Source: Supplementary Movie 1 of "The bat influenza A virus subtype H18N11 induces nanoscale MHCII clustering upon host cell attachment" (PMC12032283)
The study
H18N11 uses the protein MHCII, rather than sialic acid, as its receptor. The authors use single-molecule localisation microscopy (PALM) to study how virus and MHCII behave at the cell surface.

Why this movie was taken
It is example 1 of living MDCK-II (dog kidney) cells stably expressing wild-type human MHCII (HLA-DR15) fused to mEos3.2, a photoconvertible fluorescent protein. In this "inverse attachment" set-up, DiD-labelled virus particles are fixed to coated glass and cells are seeded on top, then imaged at 37 °C. Magenta marks the position of the labelled virus particle. The other signal, apparently grey to white, is rendered MHCII localisations; its colour is not stated. Raw images were taken at 30 ms per frame and the localisations rendered in 6 s time bins. Single panel; printed clock 0 to 120 s; scale bar 1 µm. The file has 18 frames, so use the printed clock for timing.

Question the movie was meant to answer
How is MHCII distributed at and around the virus position, and does this change over time?

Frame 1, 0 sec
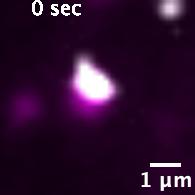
Human MHCII is already concentrated where the ventral membrane of a living MDCK-II cell should rest on an immobilised H18N11 particle; the overlap makes contact likely but does not prove it. MHCII is an αβ heterodimer that normally presents peptides to CD4 T cells and diffuses laterally in the membrane. H18N11 uses it as an entry receptor in place of sialic acid. In structural modelling one H18 trimer could bind three MHCII complexes (PMC10325068), so a virion carrying many haemagglutinins might trap receptors that diffuse past. With the virus fixed to glass, the experiment asks whether receptors accumulate there, stay or disperse. Each rendered view pools mEos3.2 localisations over 6 s.

At clock 0, a dense, elongated MHCII patch about 1.5 µm long overlaps the DiD-labelled particle but is centred about 0.4 µm to one side. Influenza virions are typically around 100 nm across, so the patch is probably larger than any direct contact; the DiD signal itself is blurred to about 1.3 µm wide, so it cannot place the virion exactly or show whether there is only one. A second, smaller MHCII patch, cut by the field edge, lies about 3.5 µm away without detectable virus label, so clustering need not require a virion. A dimmer DiD spot about 2 µm away lacks MHCII; perhaps the membrane does not touch it. Overlap was present when filming began, so this frame cannot show whether the virus recruited MHCII or met an existing cluster.

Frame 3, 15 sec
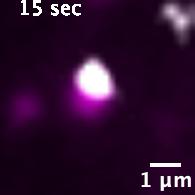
MHCII stays concentrated at the virus position for these 15 s while its distribution there keeps shifting. The patch loses the narrow extension it had at 0 s, reaches out faintly on the opposite side at 7 s, and is more compact by 15 s, still overlapping only one side of the DiD signal. In other cells MHCII mobility varies: most molecules move freely in CHO cells, while B cells hold more immobile ones (PMC3989578). Even at an assumed 0.05 µm²/s, a freely diffusing receptor would wander more than 1.5 µm in 15 s, so something probably retains these receptors or continually replaces those that leave. Multivalent binding to haemagglutinin fits, but so does a pre-existing membrane domain or a vesicle held nearby.

The changing edges could be receptors exchanging or the membrane moving, but each bin also samples different photoconverted mEos3.2 molecules. The virus-free MHCII patch is less steady: it dims at 7 s, then appears as several adjoining spots at 15 s. Saturation at the virus hides any gain or loss of receptors inside the patch.

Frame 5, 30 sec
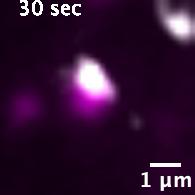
MHCII remains beside the virus through 30 s, but the patch is not fixed: its centre lies about 0.65 µm from the particle's centre at 22 s, compared with 0.5 µm at 15 s, and returns to about 0.5 µm by 30 s with little change in orientation. Small movements of a membrane structure would do this, as could uneven sampling of its receptors. Its saturated core narrows by 30 s, which could mean fewer receptors were localised there, but a single bin cannot separate departure from photoconversion and bleaching. Faint MHCII next to the patch, and an isolated spot about 1.7 µm from the particle at 30 s, may be receptors outside the cluster; each could represent only a few localisations.

The virus-free MHCII reorganises more. It condenses from several spots into a saturated patch at 22 s, and by 30 s its core lies roughly 0.4 µm away, with a curved arm around a darker interior. That shape suggests a membrane fold or a large MHCII-bearing endosome moving near the ventral surface, though this is a guess. High MHCII density therefore does not by itself indicate virus binding. The steadier position of the virus-associated patch would fit tethering to an immobilised particle, but with one structure of each kind it is weak evidence. The dimmer DiD spot still lacks MHCII.

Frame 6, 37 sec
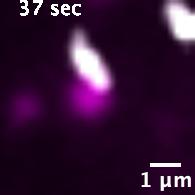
The MHCII structure beside the virus shifts and stretches away from it, leaving only one end over the edge of the particle. Its far tip extends roughly 0.8 µm farther from the virus, its near end draws back about 0.3 µm, and the area of dense MHCII overlapping the DiD signal falls by more than half. Both ends moving the same way suggests a membrane fold, or perhaps an elongated MHCII-bearing endosome, sliding or being pulled by the cell. Receptors independently exchanging at a trap would be less likely to shift this way, though one 6 s bin could still sample the structure unevenly. The DiD signal is the same reference image in every bin, so its stillness cannot exclude drift of the cell relative to the virus; simple drift alone would not lengthen the patch.

This movement makes firm anchoring to the virus unlikely, though a partial or flexible attachment remains possible. The virus-free MHCII cluster also changes, its saturated area broadening into a bent shape, so the restructuring is not confined to the virus. The faint isolated MHCII spot is gone, consistent with sparse, transient localisations.

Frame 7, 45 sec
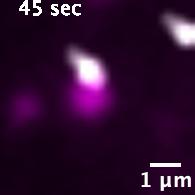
The MHCII patch shortens toward the virus, undoing much of the previous stretch. Its far tip draws back by about 0.6 µm and its saturated core shrinks to roughly half its length, while the near end stays over the edge of the DiD signal, shifting only about 0.2 µm. A receptor-rich fold or endosome partly held at the virus and free at its other end could recoil this way. The recoil does not bring the patch back over the particle: its centre is still about 0.8 µm away, compared with 0.5 µm at 30 s.

The virus-free MHCII cluster changes alike: its core also shrinks and shifts slightly the same way, and its dim tail swings to a similar angle. Shared movement of the ventral membrane, or drift, could therefore explain part of this, and fewer mEos3.2 localisations could shrink both cores without receptors leaving. MHCII remains dense at the edge of the virus, but this interval does not show virus-specific retention.

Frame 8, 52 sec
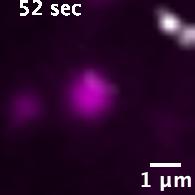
Nearly all the dense MHCII signal at the virus disappears within about 7 s, leaving a faint trace over one side of the DiD-labelled particle and a fainter one at its edge. The virus-free cluster also weakens and separates into two spots, but one still has a bright core. A field-wide drop in photoconversion or focus would therefore not easily explain the much larger loss at the virus.

No equally dense patch appears elsewhere in view, so a sideways slide within this field is unlikely. A receptor-rich fold or endosome may have lifted out of the detected layer, or the receptors may have dispersed too thinly to render as a patch. Local bleaching or dark mEos3.2 could also hide receptors still present. The unchanged DiD reference cannot show whether the membrane remains in contact. My earlier inference that receptors were probably retained or continually replaced now looks weaker, though weak residual binding remains possible.

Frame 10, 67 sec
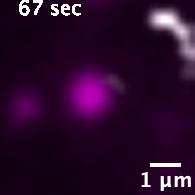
MHCII stays sparse at the virus contact for 15 s after the dense patch vanished, so this is more than a one-bin dropout. The few remaining localisations no longer lie over the particle: they form a small spot at its edge at 60 s and a faint arc about 0.7 µm long just outside it by 67 s. Some receptors may linger near the virus on the side the patch occupied, but so few localisations cannot show binding.

The virus-free MHCII recovers strongly, saturating at 60 s, then appears by 67 s as a curved band at least 2 µm long. mEos3.2 photoconversion and detection therefore still work there, strengthening the case for a local loss at the virus, though local bleaching or membrane lift-off remains possible. The band could be a membrane fold or tubule, or a moving endosome smeared over 6 s. MHCII evidently forms dense, changing structures without detectable virus, so the earlier virus-associated patch need not have been virus-induced.

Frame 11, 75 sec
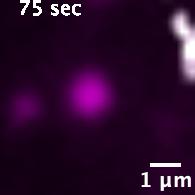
The virus position now shows no detectable MHCII: the faint arc beside the DiD-labelled particle has gone by 75 s, which weakens the idea that a few receptors were lingering there. The dense patch has not re-formed in the roughly 23 s since it vanished, so nearby receptors are not visibly accumulating at this particle. The membrane between the structures also looks empty throughout, so dispersed MHCII may fall below what this rendering displays. Sparse receptors could still touch the virus, or the membrane may have lifted away.

The virus-free MHCII stays dense but redistributes. The band's near tip draws back by about 0.7 µm, and its brightest region shifts roughly 1.3 µm along the band, saturating where the signal was dimmer at 67 s. A retracting membrane fold or an endosome moving along that path would fit, though uneven mEos3.2 sampling could contribute. The structure leaves the field, so its total MHCII cannot be judged.

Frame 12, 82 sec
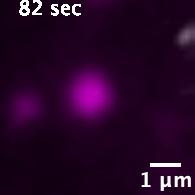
The virus-free MHCII structure now loses most of its dense signal within about 7 s, much as the patch at the virus did by 52 s. Only a dim MHCII spot persists along its former path, continuing to the field edge, with a barely visible trace about 1.7 µm away. The structure already crossed the field edge, so it may simply have slid out of view. If instead it left the detected layer, a fold flattening or an MHCII-bearing endosome moving inward could explain both losses, and the earlier disappearance need not reflect release from H18N11.

With no bright MHCII left in view, reduced photoconversion, bleaching or a focus change can no longer be checked against a second structure. The virus position still shows no detectable MHCII, about 30 s after its patch vanished, but if detection has fallen, that absence says less than it did at 75 s.

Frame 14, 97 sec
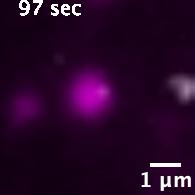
A small amount of MHCII returns to the virus position after roughly 15 s without detectable signal there. A faint spot appears by 90 s over one side of the DiD signal, just under 0.5 µm from its centre, and stays within about 0.1 µm at 97 s. Its recurrence in two bins suggests a few receptors briefly confined there, possibly by haemagglutinin or a small membrane structure; a few blinking mEos3.2 molecules could also produce it. The dense patch has not re-formed.

The virus-free MHCII almost vanishes at 90 s, leaving a dim spot at the field edge. By 97 s a moderately bright two-armed structure, well below saturation, lies about 1.7 µm from the 82 s position. A fold or endosome moving partly out of view and back fits, but it could equally be a different structure. Because the virus spot appears while the edge signal dims, and brighter MHCII then returns, a lasting detection loss at 82 s now looks unlikely.

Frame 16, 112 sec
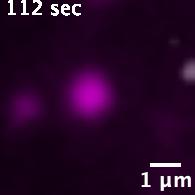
The few MHCII receptors that had reappeared at the virus are lost from view again. The faint spot seen at 90 and 97 s is gone by 105 s, and the virus position still shows no detectable MHCII at 112 s. If something held those receptors, it did so only briefly, as a weak haemagglutinin bond or a passing membrane structure would, though a few mEos3.2 molecules blinking and then bleaching would look the same.

The virus-free MHCII also vanishes at 105 s, so that bin alone could reflect poor detection. By 112 s, however, a compact MHCII spot of moderate brightness lies at the field edge, about 0.6 µm from the 97 s structure, while the virus position stays empty. A mobile endosome or membrane fold crossing the edge would explain this on-off behaviour, but it could be a different structure. Imaging also steadily uses up mEos3.2, so the sparser late signal need not mean that fewer receptors are present.

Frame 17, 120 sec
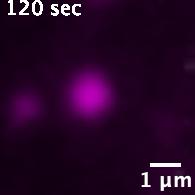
The virus position still shows no detectable MHCII at 120 s, while the virus-free MHCII fades once more: the spot at the field edge drops to a faint trace within about 0.2 µm of its 112 s position, and the dimmer spot near it disappears. A fold or endosome slipping out of view or off the ventral surface would fit, as would too few mEos3.2 localisations in this bin. With almost no MHCII left in view, the empty virus position at 120 s adds little to the 112 s observation.

Over these two minutes, dense MHCII first overlapped this particle, moved toward its edge by 37–45 s, was lost by 52 s and never re-formed; only sparse, short-lived signal returned. This suggests any enrichment here is dynamic. Individual haemagglutinin-MHCII bonds have been proposed to be of relatively low affinity (PMC10325068), which would fit, but bond strength is not measured here. Similar clusters came and went without detectable virus, so this example cannot separate virus-driven clustering from ordinary membrane traffic.

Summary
MHCII is a membrane protein that normally presents peptides to T cells, and H18N11 uses it as a receptor. A virion's many haemagglutinins could engage several receptors at once, so a particle fixed under a living cell might trap passing MHCII. Here dense MHCII already overlapped one side of the DiD-labelled particle at 0 s, centred about 0.4 µm from it. The patch stretched away from the virus at 37 s, leaving only one end over the particle's edge, and shortened by 45 s without returning, as a receptor-rich fold or endosome might. By 52 s nearly all of it was gone. A faint arc beside the particle at 67 s and a weak spot at 90–97 s were short-lived, and the dense patch had not re-formed when the movie ended at 127 s. Away from detectable virus, MHCII formed a changing structure that curved into a band at 67 s and largely vanished by 82 s; MHCII was seen near the same field edge again at 97 and 112 s, then faded. Membrane or endosome movement probably contributed to both patterns, but neither was directly labelled.

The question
Partly answered. MHCII at the virus was uneven and changed over time: dense but off-centre at 0 s, displaced with only one end over the particle at 37 s, nearly absent by 52 s, and undetected at 75–82 s and from 105 s to the end. The loss at 52–67 s is most convincing because bright virus-free MHCII remained detectable. The empty position at 120–127 s is weaker evidence, since almost no MHCII was visible anywhere. The movie does not show whether the virus recruited MHCII: overlap preceded filming, contact was not verified, and MHCII also clustered without detectable virus. In the study's second wild-type example MHCII kept appearing at the virus, and with a mutated MHCII, whose virus binding I could not check, clusters also came and went there. Recurrence alone is therefore not proof of virus-driven clustering. Sparse sampling, bleaching and saturation prevent receptor counting.

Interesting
First, dense MHCII disappeared within about 7 s both at the virus (45–52 s) and away from it (75–82 s). In other cells, vesicles packed with MHCII reach the surface as clusters that dissipate over time (PMC3989578), so ordinary traffic might explain both. I am moderately confident the first loss was local; the second structure may have left the field. TIRF with membrane, clathrin and endosome markers, plus a wider view, would test this.

Second, the virus-associated patch stretched at 37 s and recoiled by 45 s with one end over the particle's edge. This could be a mobile structure partly held by virus, but confidence is low because shared movement or drift could contribute, and the virus signal is a single reference image that cannot report drift. Fiducials, continuously imaged virus, actin inhibition and a binding-deficient haemagglutinin would help.

Third, the dimmer DiD spot shows no detectable MHCII in any frame. It might lack functional haemagglutinin or membrane contact, or be dye debris; confidence in any cause is low. Haemagglutinin staining and contact imaging across many particles would distinguish these.

